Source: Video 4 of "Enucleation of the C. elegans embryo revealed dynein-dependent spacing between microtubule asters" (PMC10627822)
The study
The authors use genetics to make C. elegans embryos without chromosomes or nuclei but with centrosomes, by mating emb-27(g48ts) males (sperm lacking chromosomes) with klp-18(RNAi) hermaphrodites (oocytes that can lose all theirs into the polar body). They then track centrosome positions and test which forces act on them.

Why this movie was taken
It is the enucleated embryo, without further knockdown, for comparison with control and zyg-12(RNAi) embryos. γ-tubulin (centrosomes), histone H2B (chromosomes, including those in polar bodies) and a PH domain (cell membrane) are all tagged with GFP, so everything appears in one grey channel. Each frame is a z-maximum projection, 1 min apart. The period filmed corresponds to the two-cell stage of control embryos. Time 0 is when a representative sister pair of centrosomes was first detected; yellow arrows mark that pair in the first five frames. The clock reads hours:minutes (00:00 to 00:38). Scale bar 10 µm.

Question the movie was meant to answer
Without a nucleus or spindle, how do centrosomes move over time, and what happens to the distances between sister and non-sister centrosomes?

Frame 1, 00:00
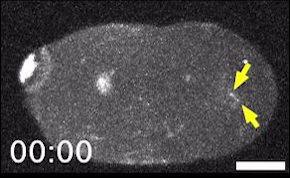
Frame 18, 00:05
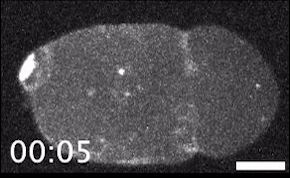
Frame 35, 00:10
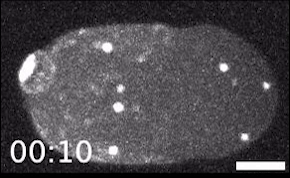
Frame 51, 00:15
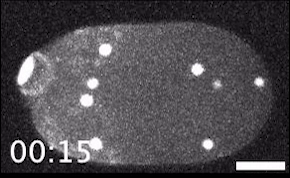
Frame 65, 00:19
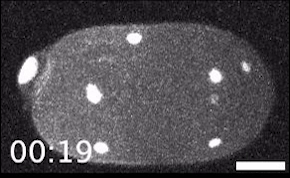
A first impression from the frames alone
The two centrosome groups keep AB-like and P1-like identities without nuclei, including while no membrane separates them. Seen: posterior γ-tubulin is compact first in the exit under way at 00:00, when the posterior sisters are tiny points and the anterior focus is still a ragged cloud. The posterior also disperses first at 00:18-00:26. Anterior foci are larger at the mitotic plateau (00:11-00:18) and clearly mature first in the next cycle (00:30-00:38). No partition is visible from 00:10 to 00:20, yet the size and exit differences persist or arise then. Known: PAR polarity, PLK-1 enrichment and stronger posterior pulling give such differences between or within normal cells. Inference: cytoplasmic or cortical gradients may set centrosome size and exit timing locally in a shared cytoplasm, with no nucleus as timer. Earlier anterior maturation may instead need the later partition, and small posterior foci may simply vanish below detection sooner.

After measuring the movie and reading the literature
Rear centrosomes usually shrink first in nucleus-free embryos
In four worm embryos without nuclei, a centrosome near the rear end was always the first one timed to lose half its γ-tubulin, much as in a normal one-cell embryo, but only one embryo shows the difference starting before a furrow or membrane could be seen.

What cannot be tested comes first: these movies contain no polarity marker or perturbation, only clipped projections, so the cause stays open. A test of when decline begins also came out mixed.

In this nucleus-free embryo, rear centrosomes reach half of their peak γ-tubulin signal at 21.2, 21.4 and 23.1 min and the two anterior ones timed at 25.0 and 26.7 min. In 4 of 4 enucleated movies timed, the earliest focus is a rear one, and in 16 of 17 front-rear pairs the front one is later, with one tie. Foci within an embryo are not independent. The margin is clear for every pair only in this movie; the smallest gap in the dyrb-1 movie is 0.3 min, and the gpr-1/2 movie holds the tie.

The claim that this happens in shared cytoplasm is narrow. Two rear foci in this movie begin to fall at 19-20 min, before the membrane appears at 21-22 min. In the other three movies the notch begins at or before the first rear decline, and one of these has no membrane signal. Onset fails to separate front from rear in two movies. Within each group, position predicts order in only 8 of 12 pairs. In the dhc-1 movie, three rear-born foci do not follow position.

Front foci have a larger mean area, but the brightest rear focus equals them and one faint focus lowers the rear mean. Sperm from emb-27 males bring variable centrosome numbers, so some foci may be weak for that reason. Growth in this cycle shows no clean front lead. The obvious lead at 00:30-00:38 occurs after membranes divide the embryo.

The label "AB-like and P1-like" has the wrong sign for exit. In the one control opened, AB leaves mitosis before P1. Early rear loss instead resembles the two poles of one zygote, where posterior PCM disassembles faster and flattens. My inference, about 55%, is that these embryos retain that zygote-like difference a cycle later. Furrowing, pulling, and weak or deep foci remain live alternatives. The gpr-1/2 result, one movie, argues against pulling alone.

One crossed centrosome in V2 ends near its rear sister's timing, but it dims earlier and then recovers, so centrosome-carried memory is unlikely on this evidence.

The text passages read and the figures viewed in the source paper give distances and trajectories, not size or exit timing along the axis. What is new is only the setting: no nuclei and more than two centrosomes. Unsaturated z-stacks with par-2 or par-3 RNAi, including embryos that never furrow, would decide it.

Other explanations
1) Partition makes or enlarges the difference (about 15%). For: notch at or before first rear decline in V2, V6, V9. Against: V4 tip and lateral foci decline at 19-20 min, membrane seen at 21-22.
2) Stronger posterior cortical pulling alone (about 10%). For: rear foci flatten near the cortex in V4. Against: order persists in 1 gpr-1/2 RNAi movie, rear 19.4 and 23.1 vs 25.1-29.3 for the rest; knockdown strength was not measured here. The published effect on posterior rate is about 27%.
3) Small, deep or clipped foci, or weak emb-27 centrioles, fall first (about 15%). For: earliest foci are often the weakest (V9 tip peak 119, V6 139, V4 128); max projection; clipping. Against: half-peak normalisation and one matched pair in V4. Bleaching should affect both ends.
4) Separate AB-like and P1-like clocks (about 5%). For: anterior leads at 00:30-00:38. Against: exit order opposite to the control (1 movie), and that lead coincides with real partitions.

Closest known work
Nearest opened: PMC5829501. In the nucleated zygote posterior GFP::SPD-5 disassembles faster and flattens; gpr-1/2 RNAi slows posterior disassembly only about 27%. Same: order and flattening. New here: no nuclei or spindle, more than two centrosomes, γ-tubulin, and one cycle later, in 4 movies.
PMC7859328 (opened): review; PLK-1 enriched in anterior cytoplasm, AB divides about 2 min before P1. A candidate cause, untested here.
PMC13643532 (abstract only): polarity gives distinct anterior and posterior disassembly in the one-cell embryo; some tags alter flattening.
PMC10898259 (abstract only): limiting component sets centrosome size in C. elegans; not position.
PMC10627822 (source, partly read): same embryos, distances only.

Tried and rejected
Withdrawn from my first draft: (a) that V6 also declines before any partition; it has no membrane label, and its notch starts with the first rear decline. (b) That the crossed V2 focus shrinks together with its sister; it dims earlier and recovers. (c) That loss is graded by position; within groups only 8 of 12 pairs fit.
Merged anterior pairs (V4 A2/A3, V9 A2) were left untimed; they are still bright late, so omission does not favour the claim. Tracks were hand-linked from detections. Automatic detection in the first and last minutes failed (arrows, digits, membranes), so 00:30-00:38 is by eye. Tests that cannot be run here: volumes from z-stacks, unsaturated intensities, polarity perturbation, embryos that never furrow, and centrosome photomarking. V5, V8 and V10 were not opened (limit of five).

